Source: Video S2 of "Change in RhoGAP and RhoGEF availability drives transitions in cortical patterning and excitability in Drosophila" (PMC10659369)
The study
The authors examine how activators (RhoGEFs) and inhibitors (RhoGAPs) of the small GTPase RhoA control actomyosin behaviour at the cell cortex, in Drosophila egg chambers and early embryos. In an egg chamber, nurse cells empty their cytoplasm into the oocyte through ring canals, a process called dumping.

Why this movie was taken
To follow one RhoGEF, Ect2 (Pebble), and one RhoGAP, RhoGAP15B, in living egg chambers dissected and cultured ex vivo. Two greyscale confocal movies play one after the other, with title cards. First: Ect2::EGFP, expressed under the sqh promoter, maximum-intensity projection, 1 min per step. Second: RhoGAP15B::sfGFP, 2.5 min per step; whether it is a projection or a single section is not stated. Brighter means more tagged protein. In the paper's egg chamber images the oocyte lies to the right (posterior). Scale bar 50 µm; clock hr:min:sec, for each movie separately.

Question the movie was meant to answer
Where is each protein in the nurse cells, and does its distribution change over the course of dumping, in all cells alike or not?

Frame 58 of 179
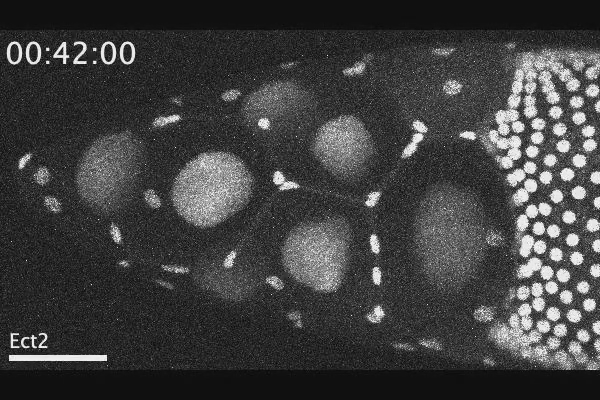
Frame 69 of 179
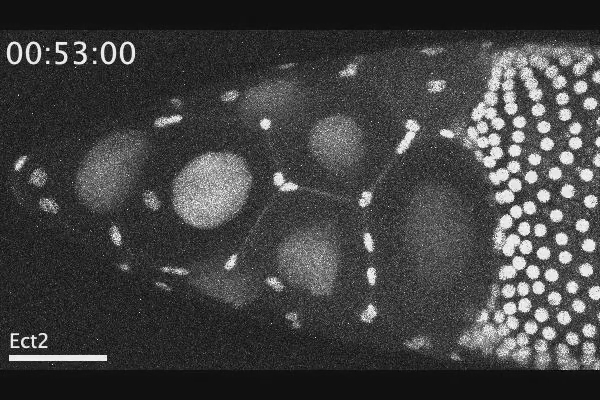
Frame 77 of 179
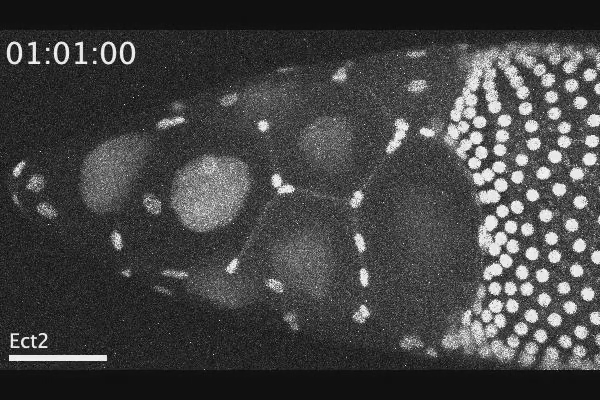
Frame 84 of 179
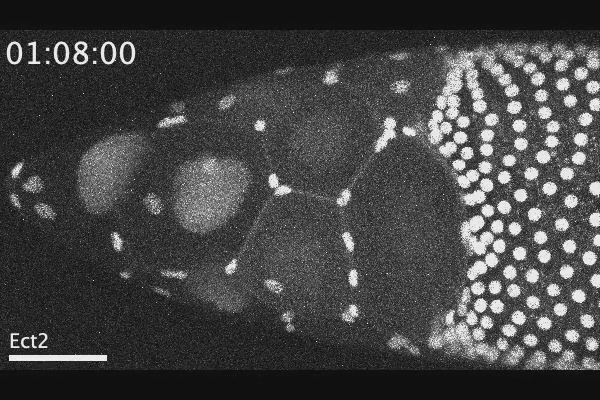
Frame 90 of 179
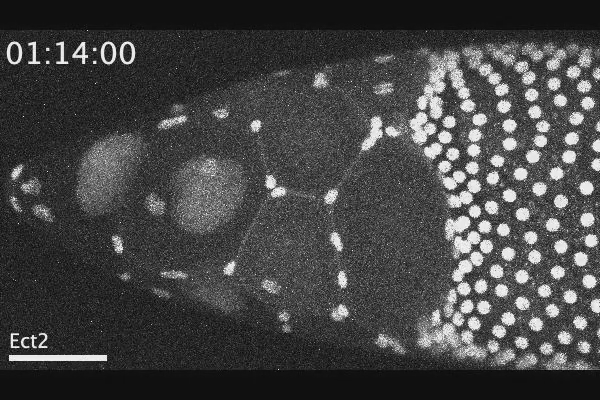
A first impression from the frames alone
Nuclear Ect2 is released cell by cell, sweeping roughly from the oocyte end to the anterior tip. Seen: the dorsal posterior nucleus loses its outline by about 0:42, the large posterior one by about 1:01, the central pair by 1:08–1:14, the next anterior one by 1:25–1:35 and the foremost one by 1:46–1:59. Cytoplasm brightens as each nucleus fades. At 1:30 the foremost nucleus is still full while its neighbours are hazy. Inference: a cue spreads through the cyst, or each cell crosses a local threshold, and this sets when a RhoA activator can reach the cytoplasm and cortex. The order might follow ring canal distance from the oocyte, physical distance, or cell size. One chamber cannot separate these.

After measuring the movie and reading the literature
Nurse-cell nuclei leak Ect2 in posterior-to-anterior order
In one filmed fly egg chamber, seven nurse-cell nuclei lost a cell-contraction activator one after another, roughly from the egg side to the far tip, which the authors already report and plot.

While nurse cells empty into the oocyte, a RhoA activator stored in their nuclei appears in the cytoplasm, at different times in different cells. What this movie cannot test is why: it has no lineage marker, no depth stack, no nuclear-envelope marker and no perturbation.

The sweep itself is there, in one chamber. Of eight visible nuclei, seven could be timed. Half of the nuclear Ect2 is gone at 49 min in the large posterior nucleus, 57.5 and 59 min in the central pair, 64 and 71 min in two anterior caps, 73 min in the next anterior nucleus and 106 min at the tip. Twenty of 21 pairs of nuclei follow position, 19 of 21 at an earlier threshold. The steps are short except for the tip. The dorsal posterior nucleus, said to be first, is too faint and overlain to time. The cytoplasm brightens in the three cells where it could be measured cleanly, out of five tried, which argues against those nuclei merely leaving the projection; for the caps and the tip this is not excluded. Bleaching is unlikely, since the tip nucleus stays bright to about 95 min while the others fade.

A measurement against a simple sweep comes from the RhoGAP15B segment. All four measured cells lose nuclear signal, but only two of six pairs follow position: the oocyte-side dorsal cell is last, at 40 min, while its neighbour is first, at 12.5 min. It is one chamber of unknown depth, so focus may explain it. The other three movies opened carry only myosin.

The source paper reports the finding. Figure 3 is titled with it; 3A appears to show this chamber; 3D plots exit time against ring-canal distance in 11 chambers using PCNA; 3E ties exit to wave order; S2A shows Ect2 and PCNA leaving in the same order; Figure 6 draws the model; the video caption states it. The reader's proposed lineage test has thus been done by proxy.

The reader's inference, a spreading cue or a local threshold, remains open. The authors attribute release to loss of nuclear envelope integrity in dying nurse cells, in line with a review of early permeabilisation under follicle-cell control. PCNA leaving in the same order favours general leakage over regulated export; this is inference. My reading is leakage, ordered on average by cyst layer, with size and distance confounded. The result is real and already reported; what is left is timing detail and one unexplained exception.

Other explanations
(1) Nuclei leaving the projected volume: about 0.05 for the large nuclei; not excluded for the dorsal posterior nucleus, the two anterior caps and the tip, which lack a clean cytoplasm trace. Against it elsewhere: cytoplasm rises in 3 of 3 clean cells and single slices in Fig. 3A' of what looks like the same chamber show it. A depth stack would be the test; none is available. (2) Bleaching or display scaling: about 0.01. (3) Regulated Ect2 export as at mitotic entry: about 0.1-0.15; PCNA leaving in the same order favours general leakage, but the 10-15 min lag leaves room for export or size-dependent leak; untested. (4) A spreading cue, from the cyst or from stretch follicle cells, versus each cell crossing its own threshold: not separated here or in the paper, about even. (5) Plain physical distance sets the order: about 0.15; fits the Ect2 chamber (20 of 21 pairs), fails in the RhoGAP15B chamber (2 of 6), whose focus and section depth are unknown.

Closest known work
Nearest: PMC10659369 (source, opened): same finding from the same movie, with lineage-layer statistics by PCNA proxy. Left as new: only minute-by-minute half-times for 7 nuclei, and a position exception in one RhoGAP15B chamber. It cites its ref. 13 for PCNA exit in dumping order; that paper was not found in searches and not opened. PMC8228772 (review, opened): nuclear permeabilisation begins at stages 10-11, is delayed by drpr/Ced-12 knockdown in stretch follicle cells; nuclei collapse asynchronously; no Ect2 and no posterior-to-anterior order in the passages read. PMC6613820 (opened): asynchronous acidification and clearance, stages 13-14, a later event. PMC12716865 (opened): follicle cells control final steps including nuclear membrane breakdown. PMC4359025 (opened, abstract passage only): Ect2/Pbl release at mitotic entry drives Rho and myosin; different cells. PMC12404997 and PMC10802709 (search abstract only): Ect2 in the cytoplasm under confinement; the latter reports escape on nuclear envelope rupture. PMC7206136 not available.

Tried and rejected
Fixed ROI for the dorsal posterior nucleus: taken over by follicle nuclei; replaced by a contrast measure that gives no half-time. Cytoplasm of the central ventral and tip cells: contaminated on two attempts, dropped. RhoGAP15B discs without a cytoplasm reference and single placements, replaced by jittered placements, which moved the second dorsal cell from about 8 to 12.5 min. Saturated follicle nuclei as bleaching control: not valid. Myosin movies by eye for nuclear exclusion: no usable nuclear outline. Searches for the earlier PCNA work: nothing open.

